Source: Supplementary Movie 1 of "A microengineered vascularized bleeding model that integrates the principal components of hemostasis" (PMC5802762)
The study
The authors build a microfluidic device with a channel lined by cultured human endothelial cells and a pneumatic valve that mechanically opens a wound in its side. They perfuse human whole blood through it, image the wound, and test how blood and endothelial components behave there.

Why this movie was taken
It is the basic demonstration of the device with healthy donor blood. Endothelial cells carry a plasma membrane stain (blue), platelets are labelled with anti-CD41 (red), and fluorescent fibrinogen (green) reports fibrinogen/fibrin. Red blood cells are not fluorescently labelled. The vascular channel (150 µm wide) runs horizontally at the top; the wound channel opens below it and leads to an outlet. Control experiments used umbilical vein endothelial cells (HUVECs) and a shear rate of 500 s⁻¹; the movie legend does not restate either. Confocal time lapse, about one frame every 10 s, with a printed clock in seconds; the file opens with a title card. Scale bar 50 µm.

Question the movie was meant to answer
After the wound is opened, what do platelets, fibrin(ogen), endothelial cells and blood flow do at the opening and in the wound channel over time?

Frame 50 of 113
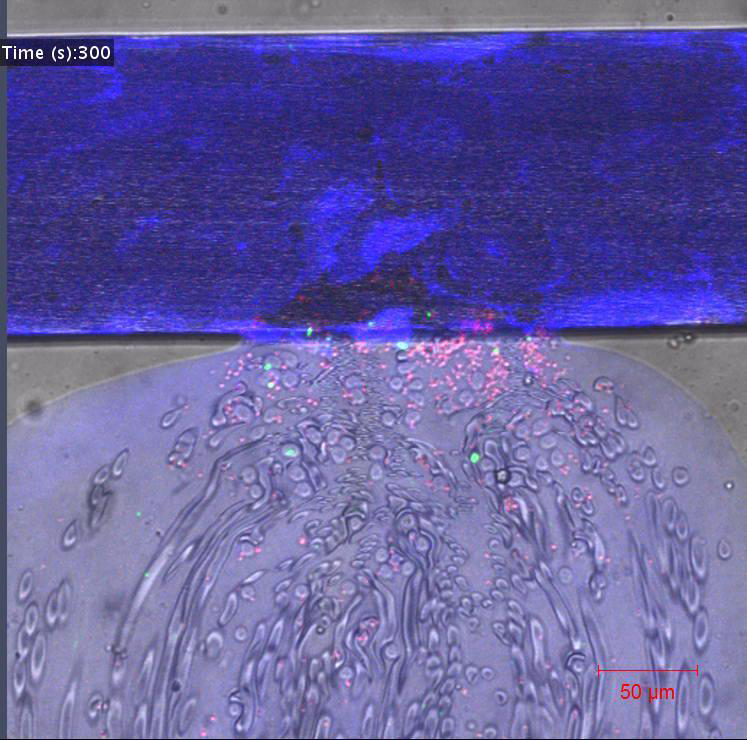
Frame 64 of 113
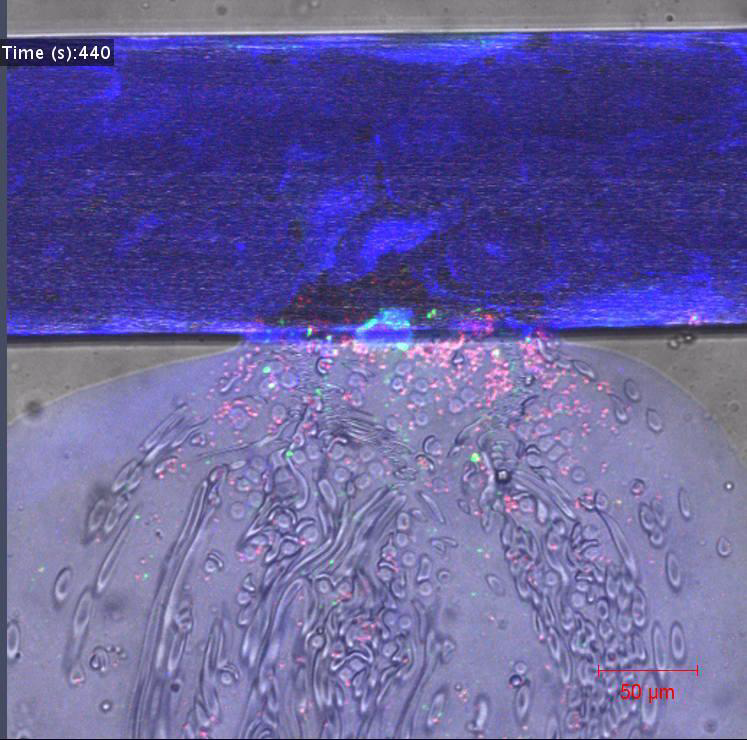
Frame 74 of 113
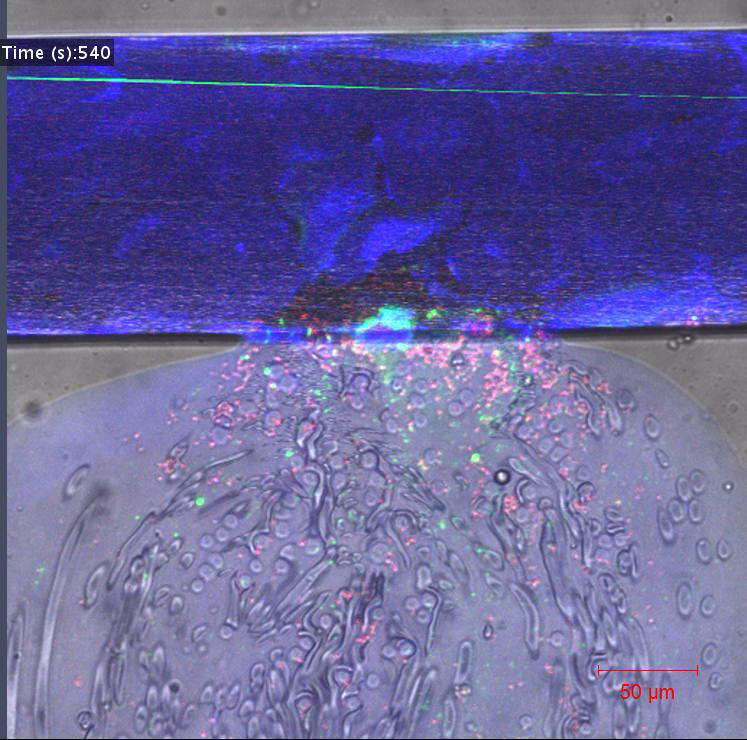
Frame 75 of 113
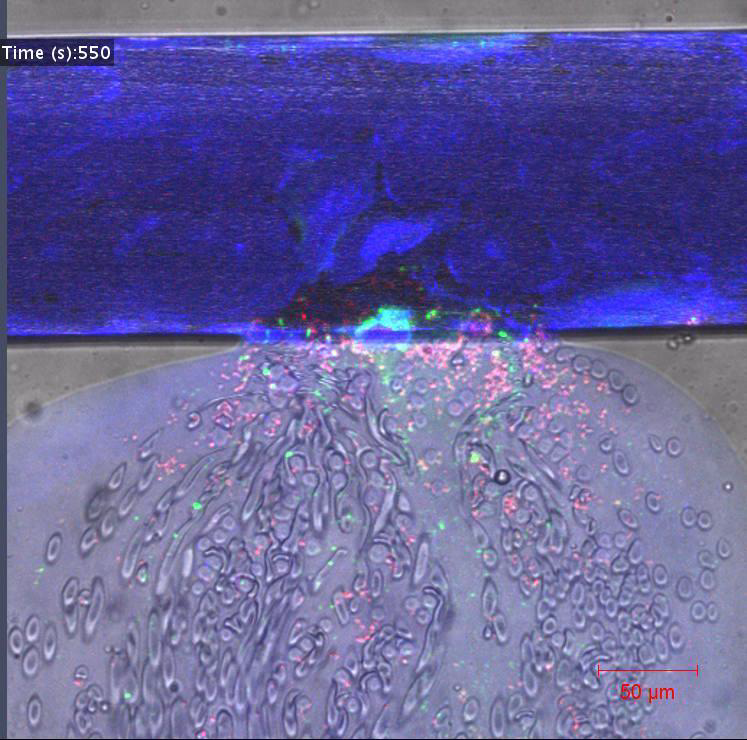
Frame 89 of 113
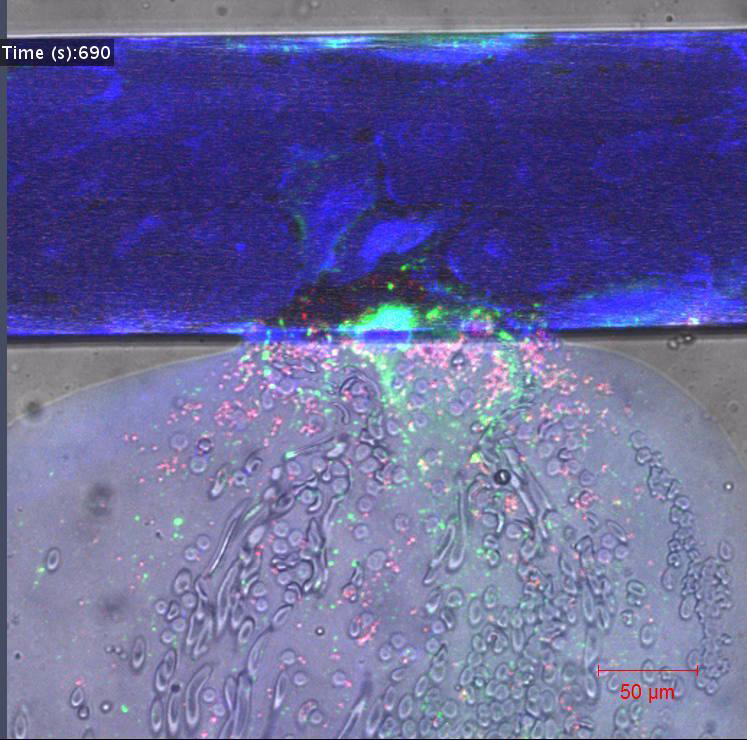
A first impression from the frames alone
A second gap may open slowly between endothelial cells and later collect fibrinogen. Seen: a small unstained spot next to the ring-outlined cell (about 220 s) becomes a dark crescent by about 450 s, with further dark patches farther into the lumen by about 550-570 s, roughly 35 µm from the original edge. The neighbour's rim becomes easier to see, and fibrinogen signal appears in and beside the crescent from about 610-640 s. This qualifies my earlier statement that the gap hardly changes. Known: thrombin makes endothelial cells contract and open junctions. Inference: cells at the margin may retract minutes after the tear and expose new surface that then takes fibrinogen. Changing contrast through flowing blood is a serious alternative.

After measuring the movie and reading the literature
One crack beside a wound slowly widens
In one movie of a model blood vessel, a small crack beside a fresh wound was already there within about a minute and a half, and the edge of one lining cell then moved back about 3-4 micrometres, mostly between 5 and 13 minutes.

A tear in the endothelial lining is usually treated as made once, by the valve, and then plugged. The first reader asked whether a second gap opens minutes later at the downstream corner of the tear, then collects fibrinogen.

What could not be tested comes first: focus drift without z-stacks, the cause of any movement, and recurrence by tracking. The result rests on one cell margin in one movie.

The gap is real but does not first appear at 220 s. Averaged frames show the small crescent at 80-110 s, with faint traces at 10-30 s. Its core is as dark as the bare floor of the main tear from frame 30 on. Near-saturated stain hid it early, so the apparent opening is partly a display effect.

What does change is its far edge. The bright rim of the ring-outlined cell moves away from the wound by 5-8 px, about 3-4 µm, in all four row bands measured, mostly between about 300 and 800 s. From frame 50 the channel wall, the bright cell and the corner of the main tear stay within half a pixel sideways, and the ring cell's other side does not follow. Earlier registration has outliers and the cell's centre spot could not be tracked. The rim moves least while brightness falls fastest, although both trend together (correlation -0.72 after frame 50). The published blue-only panels show, by eye, the broader crescent at 10 min.

The main tear's upper edge and left corner did not move, so this is not a general enlargement. Neighbouring clefts darken, but injured cells are reported to lose membrane stain, and one supposedly late dark dot was already dark early.

The fibrinogen claim is mostly unsupported. The open crescent stays almost free of green until about 860 s; signal at 610-660 s is beside it; the vacated strip turns green only at about 800 s, as green rises on many cell margins. Fibrin on damaged endothelial edges is already shown by the authors.

Contraction, released tension and flow pushing the margin downstream all predict this motion. By eye, gaps also enlarge in vWF-blocked and haemophilia blood but not in the annexin experiment, 2 of 3.

The passages read describe near-instantaneous detachment, typically of one cell, and do not mention later widening, although Fig. 1e displays it. Endothelial retraction is familiar; this is one modest instance. Raw z-stacks with PAR1 or ROCK inhibition, and with flow altered, would decide it.

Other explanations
(a) Changing contrast through blood: unlikely as sole cause (about 10%). For: rim-brightness correlation -0.48 and -0.72. Against: the rim moves least while brightness falls fastest, landmarks stay still from frame 50, blue-only figure agrees. It does explain why the crescent SEEMED to appear at about 220 s.
(b) Focus or z drift: a slanting rim could shift in x. For: no z data, y offsets in early frames. Against: neighbours keep x position, rim sharpens. About 15%, not excluded.
(c) Stain loss from injured cells, reported in Fig. 4 and text: a good rival for the darkening bright cell and clefts (about 40% for those), poor for a moving bright rim.
(d) Flow pushing the margin downstream: predicts the same direction; not separable from contraction.
(e) Thrombin/PAR1 contraction: untested; perhaps 25% as main driver. Widening by eye in haemophilia blood weakly counts against a need for normal thrombin generation.

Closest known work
Nearest opened: PMC5802762 (source; opened in part). Same: this very experiment, crescent visible in Fig. 1e, fibrin at damaged edges, stain loss. Left as new: only the measured, gradual 3-4 µm displacement of one margin. PMC9412763 (opened, keyword passages): later work in the same type of device, on MBL/MASP-1; passages seen do not describe endothelial retraction. PMC6062096 and PMC6519803 (not opened, abstract openings only): thrombin-linked junction disruption and intercellular gaps, without a tear or bleeding device as far as seen. Thrombin-induced endothelial contraction is established knowledge.

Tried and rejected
Half-maximum gap width jumped when the threshold crossed into the primary gap, so rim centroid was used. Blue-minus-red/green stain was blocky from chroma compression and later altered by fibrinogen. Dense optical flow was dominated by noise and saturation. Floor-to-cell scaling before frame 30 is meaningless because the two references converge. Output for distant control ROIs was cut off and is not used. Whole-cell translation could not be tested with the centre spot. Tracking was not run in other movies. Literature searches gave only indirect matches.

